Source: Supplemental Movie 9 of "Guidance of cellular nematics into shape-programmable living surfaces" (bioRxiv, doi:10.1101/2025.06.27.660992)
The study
The authors grow layers of NIH-3T3 mouse fibroblasts, elongated cells that align with their neighbours (a "cellular nematic"). Adhesive fibronectin micropatterns with thin non-adhesive lines set the direction of alignment and the position of topological defects, the points where alignment is lost. They measure the forces in these layers, then release the layers from the substrate and compare them with simulations.

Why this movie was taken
It is the basic test of release for a layer with two defects on an elliptical pattern. The layer is detached enzymatically with collagenase; according to the matching figure, it was first treated with Blebbistatin to lower contractility and prevent fracture. Grey is phase contrast. Green is nuclei imaged by spinning disk confocal in a single plane, z = 0 µm, so nuclei outside that plane may not appear green. Single panel, seen from above. A clock in minutes is printed, from 0 to 3 min; there is no scale bar in the frames shown.

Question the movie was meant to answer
What happens to the outline, size and shape of the layer, and to the in-plane nuclei, when the layer is detached?

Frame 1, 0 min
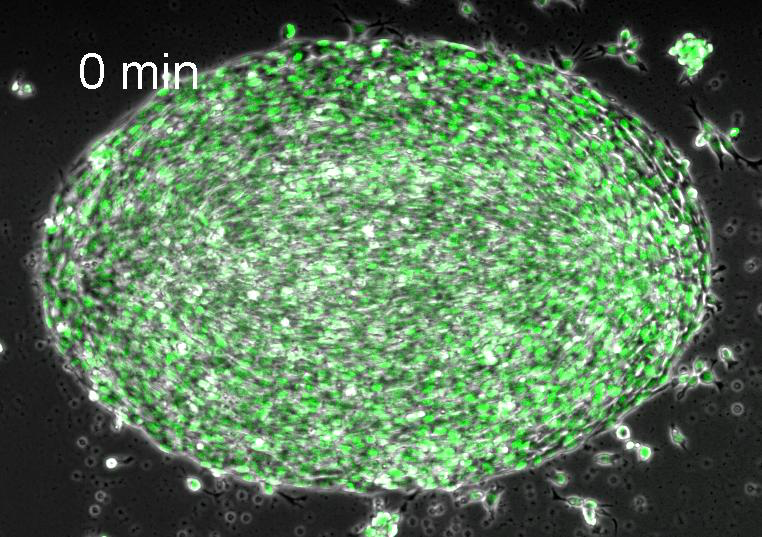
The system is a confluent sheet of NIH-3T3 fibroblasts, spindle-shaped cells that align with their neighbours and so behave as a nematic. In such layers, actomyosin pulls mainly along each cell's long axis. Cell-cell contacts and shared matrix carry that tension through the sheet, and integrin adhesions to the fibronectin pattern balance it. Collagenase should digest the collagenous matrix that helps anchor the sheet while largely sparing cell-cell junctions, so release tests what shape the layer takes once the substrate no longer resists its internal stress. Blebbistatin inhibits myosin II, so the stress left is probably reduced but not abolished.

At 0 min the layer still appears anchored: it fills a smooth ellipse with no tears or retracted margin, and labelled nuclei appear from rim to centre, as expected if the sheet lies flat through the confocal plane. Central fibroblasts run along the long axis, whereas those at the rim, clearest at the right end, follow the curved edge. These two orientations must be reconciled near each end, where the two defects, probably of +1/2 type, should sit, though their cores are hard to pinpoint here. Scattered fibroblasts outside, some still spread with thin processes, offer a reference for detachment without a surrounding sheet.

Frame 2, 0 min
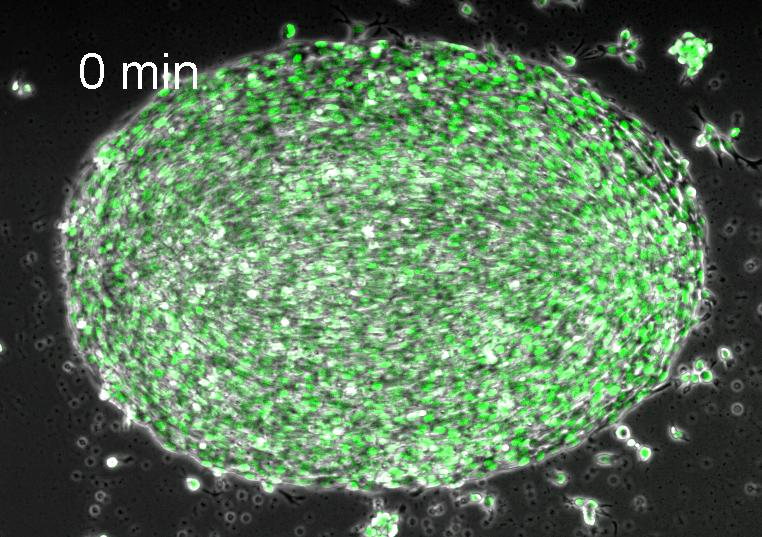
The sheet has begun to let go and shorten along its long axis, starting at its ends, within the first minute. The left rim has retracted noticeably and flattened into a blunter cap, the right rim has moved in only slightly, and the long flanks have barely shifted. Rim fibroblasts at the left end moved inward, while cells only a little deeper moved far less and those in the middle stayed put. The left cap is therefore compacting against an interior that is probably still anchored, or balanced by tension from both sides.

The rim recoils without tearing, so cell-cell contacts appear to carry the load. Shortening parallel to the central fibroblasts fits stored tension along cell axes, though earlier loss of adhesion at this end could also explain the asymmetry. Some cells outside are rounding and pulling in processes, consistent with collagenase weakening adhesion. Rim nuclei remain labelled, so there is no clear sign yet of the sheet leaving the confocal plane.

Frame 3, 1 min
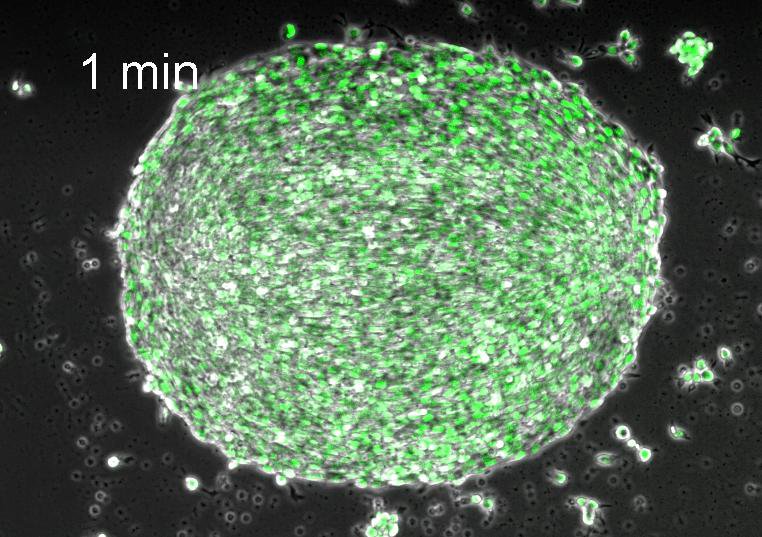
The sheet is now shortening from both ends. Its long axis has lost roughly another 15% while its width has barely changed, so the ellipse is becoming rounder. The right cap has now joined in and retracts almost as fast as the left, but it has not caught up: in total the left rim has moved inward by about 11% of the starting length and the right by about 7%. The left end's lead fits an earlier release there. Deeper fibroblasts behind the left rim have now moved inward too, with displacement fading to almost none at the centre, where the tissue has shortened by only about 3%. Compaction is therefore spreading inward, as expected if residual actomyosin and elastic tension pull mainly along the aligned cells. Flanks that are still adherent could also limit narrowing.

The rim remains continuous and has become brighter in phase contrast, probably because its cells are rounding or the edge is thickening. Just inside the left rim, a band has lost many in-plane nuclei although phase contrast still shows cells there, and rim nuclei remain labelled. The sheet may be starting to lift or buckle near the expected defect, but a single plane cannot give the direction or separate lifting from local thickening.

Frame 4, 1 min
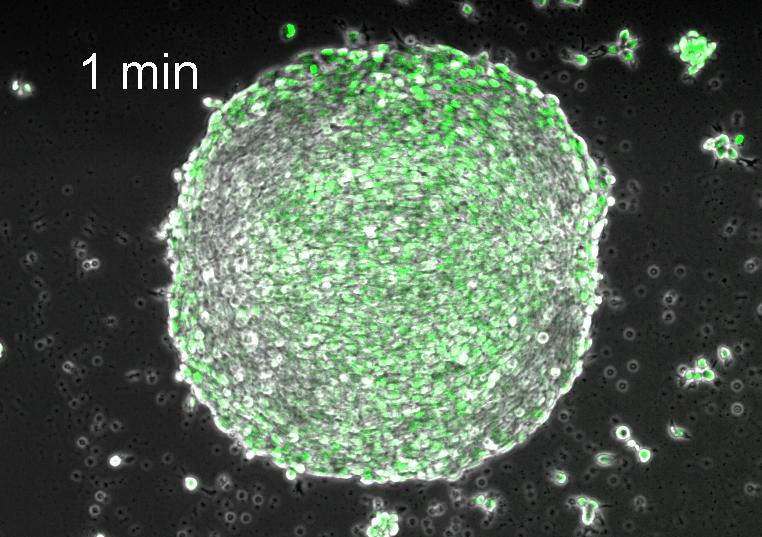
Contraction has now reached the middle of the sheet, which is nearly circular: the long axis has lost almost another fifth, about a third in total, while the short axis has hardly changed. Both caps moved inward by similar amounts. The midpoint of the tissue stayed put, but the fibroblasts on either side drew toward it, so the central tissue shortened by about 19% along the original cell axis and by almost nothing across it. The centre was nearly unstrained until now, so it has probably lost its grip on the substrate. Central fibroblasts still run along the old long axis but look shorter; this fits anisotropic shortening along aligned cells rather than a rim tightening evenly around the tissue. Flanks that remain attached could still help to hold the width.

The loss of in-plane nuclei has widened into a broad crescent behind the left rim, and patches have appeared behind the right rim. Phase contrast still shows cells there, while nuclei at the centre, flanks and rim stay labelled. This strengthens the case for bending near both expected defects. Because the substrate blocks downward motion, these regions have probably bulged upward between a low rim and centre, though thickening could contribute. The rim, now studded with rounded cells, remains continuous, so cohesion holds.

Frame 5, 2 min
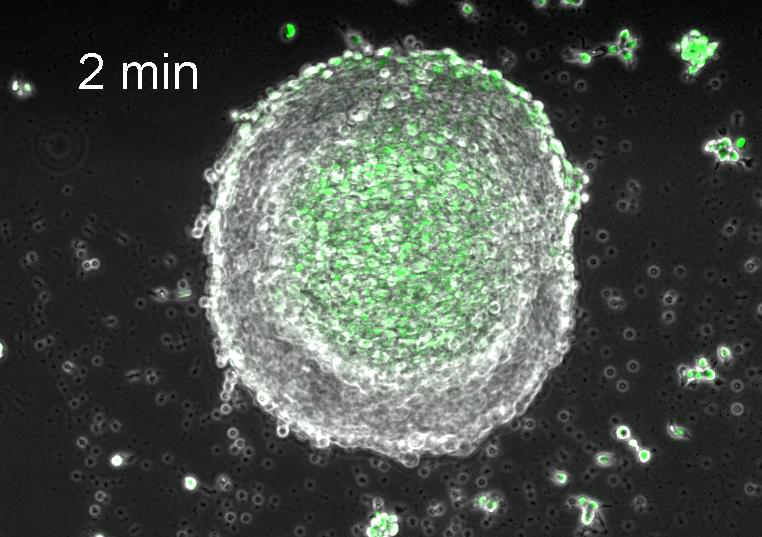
The sheet is folding out of the plane at its margin while its centre keeps contracting in the plane. The central tissue shortens by about another 22% along the original cell axis, at least as fast as in the previous interval, and does not narrow across it. The old long axis of the outline loses about another 14% and the old short axis only about 5%, so the outline is now slightly longer across the original axis. The lower flank has drawn inward and lost its in-plane rim nuclei, so it has probably let go; its small retraction, together with a centre that shortens only along its cells, favours anisotropic cell tension over flank adhesion as the reason the width was preserved.

In-plane nuclei now persist in a central disc and along the upper and upper-right rim. Phase contrast still shows cells throughout the dark ring, with a bright ridge at its lower inner border, consistent with a steep wall or fold. The centre probably stays low while the margin rises like a bowl, so the low rim noted earlier was only temporary around much of the edge. Some of the short-axis loss is therefore probably tilt. The upper rim, barely displaced, may still be adherent. The sheet remains in one piece.

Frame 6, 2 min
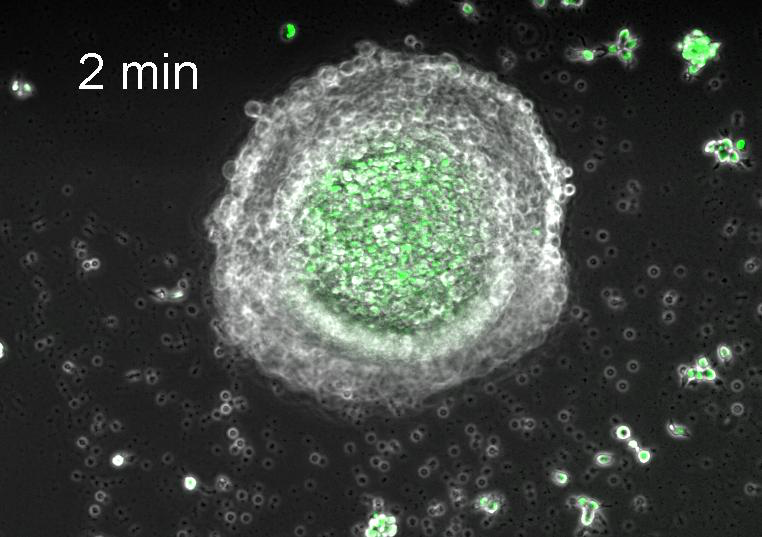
The sheet now folds upward around its whole margin, making a cup with a low central floor. The upper and upper-right rim, which an earlier note suggested might still be adherent, has lost almost all its in-plane nuclei while barely moving inward, so it has probably let go and lifted. The lower flank draws in clearly, shortening the old short axis by about 13% in projection, and its rim blurs while cells on the substrate outside stay sharp. That supports real elevation over thickening alone.

In-plane nuclei are now confined to a smaller, rounder disc, bordered below by a smooth bright band, probably the steepening wall seen nearly edge-on. The floor as a whole stays in place but shortens by another 11 to 14% along the old cell axis, more slowly than before, and if anything widens slightly across it. The lost width therefore comes from the folding flanks, not from the floor. Central fibroblasts look shorter and rounder, with weaker alignment, so residual tension there is probably still being released. Wall and floor may contract unequally through the sheet's thickness, driving the curling, but one plane cannot show this. The tissue remains unbroken.

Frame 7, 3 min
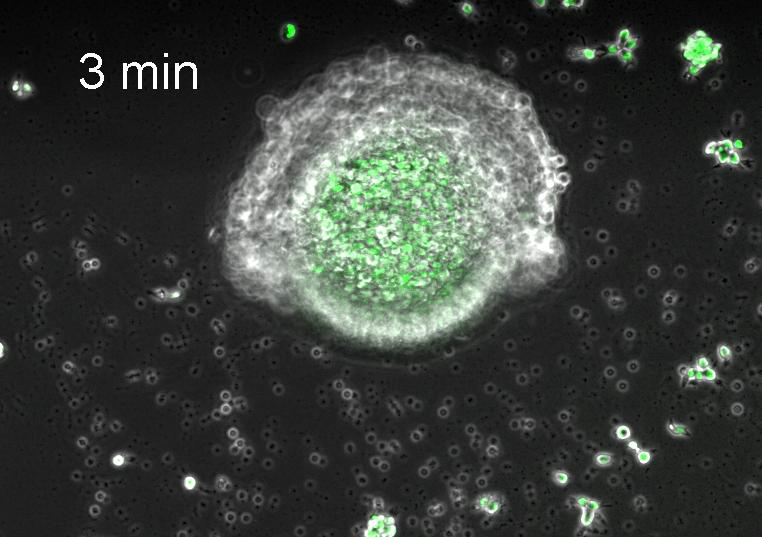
The cup is now closing on one side: the lower flank has swung up and probably inward past vertical, while the upper margin stays flared. Phase contrast no longer shows the broad apron of cells beyond the bright band, which now forms the tissue's outer edge. The old short axis loses nearly a fifth in projection and the old long axis only about 5%. The central floor still shortens by about 8% along the old cell axis but does not narrow across it, so this flank disappears from the outline mainly by rotating rather than by in-plane contraction, supporting the view that the band is a steep wall.

The fold ends in two blurred, out-of-plane lobes at the left and right, where the raised flank probably bunches against the less folded margin. The disc of in-plane nuclei shrinks only slightly, mostly along its lower border, as expected if bending continues there. Uneven detachment or unequal contraction through the thickness could explain the lopsidedness. No tear is visible, though the folded flank's own rim is hidden.

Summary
The aligned fibroblasts behave as a prestressed sheet: tension, probably from residual actomyosin and stretched cells and matrix, acts mainly along their long axes and is balanced by substrate adhesion. As collagenase releases the sheet at 0 min, it shortens from its ends, first at the left. By the later 1 min frame contraction has reached the centre, and the long axis has fallen by about a third while the width has hardly changed, turning the ellipse nearly circular. Meanwhile, nuclei leave the plane in crescents behind both end rims, although phase contrast still shows cells there, so in-plane contraction overlaps with the start of bending. By 2 min the rim has also left the plane and nuclei remain only in a central disc, consistent with a cup around a low floor, which is still contracting along its cells. By 3 min the lower flank has folded up, probably inward, while the opposite margin stays flared. The recording continues to 5 min: the cup keeps its lopsided form and loses about another quarter of its projected area, ever more slowly along the cell axis, so it is approaching rest without reaching it. The sheet remains cohesive, with no visible tear.

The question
On detachment, the sheet shortens along its original cell axis, becomes nearly circular (1 min), then curls into a lopsided cup (2 to 3 min). By 3 min, its projected long axis is about half and its short axis about two-thirds of the starting length. These losses differ in origin. The central floor has itself shortened by about half along the cells, so real in-plane contraction can account for the long-axis loss there; it has not narrowed across them, so the short-axis loss is mostly flanks rotating out of the plane. Peeled sheets of aligned 3T3 fibroblasts also contract more along the cells than across them, and their contraction is robust to cytoskeletal drugs (PMC13274700), so the tension need not come only from myosin. In-plane nuclei, initially everywhere, disappear behind the end rims first, then around the whole margin, leaving a central disc. The movie answers clearly for outline, projected size and nuclei, but only partly for shape: upward bending is inferred, and height and curvature need a z-stack.

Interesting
First, nuclei leave the plane behind the end rims before the flanks (1 min). The expected defects may start the bending, or the ends may simply detach and compact first. Moderate confidence in the order, low in the cause; test with fast z-stacks, moved defects, and ellipses lacking end defects.

Second, the centre is almost unstrained until the first 1 min frame, then shortens along its cells by about a fifth in each of the next two half-minute steps, and its fibroblasts go from elongated and aligned to rounder and less aligned (2 to 3 min). Release may let cells recoil and erase the nematic order that guided contraction. Confident in the shortening, moderate for cell shape, because thickening blurs outlines; test by segmenting membrane-labelled cells in 3D.

Third, several isolated cells outside pull in processes but stay in place while the sheet peels away. Collective tension may speed detachment, or these cells may hold on through different matrix. Confident in the observation, low in the cause; test by varying Blebbistatin dose and patch size while timing detachment and imaging adhesions.

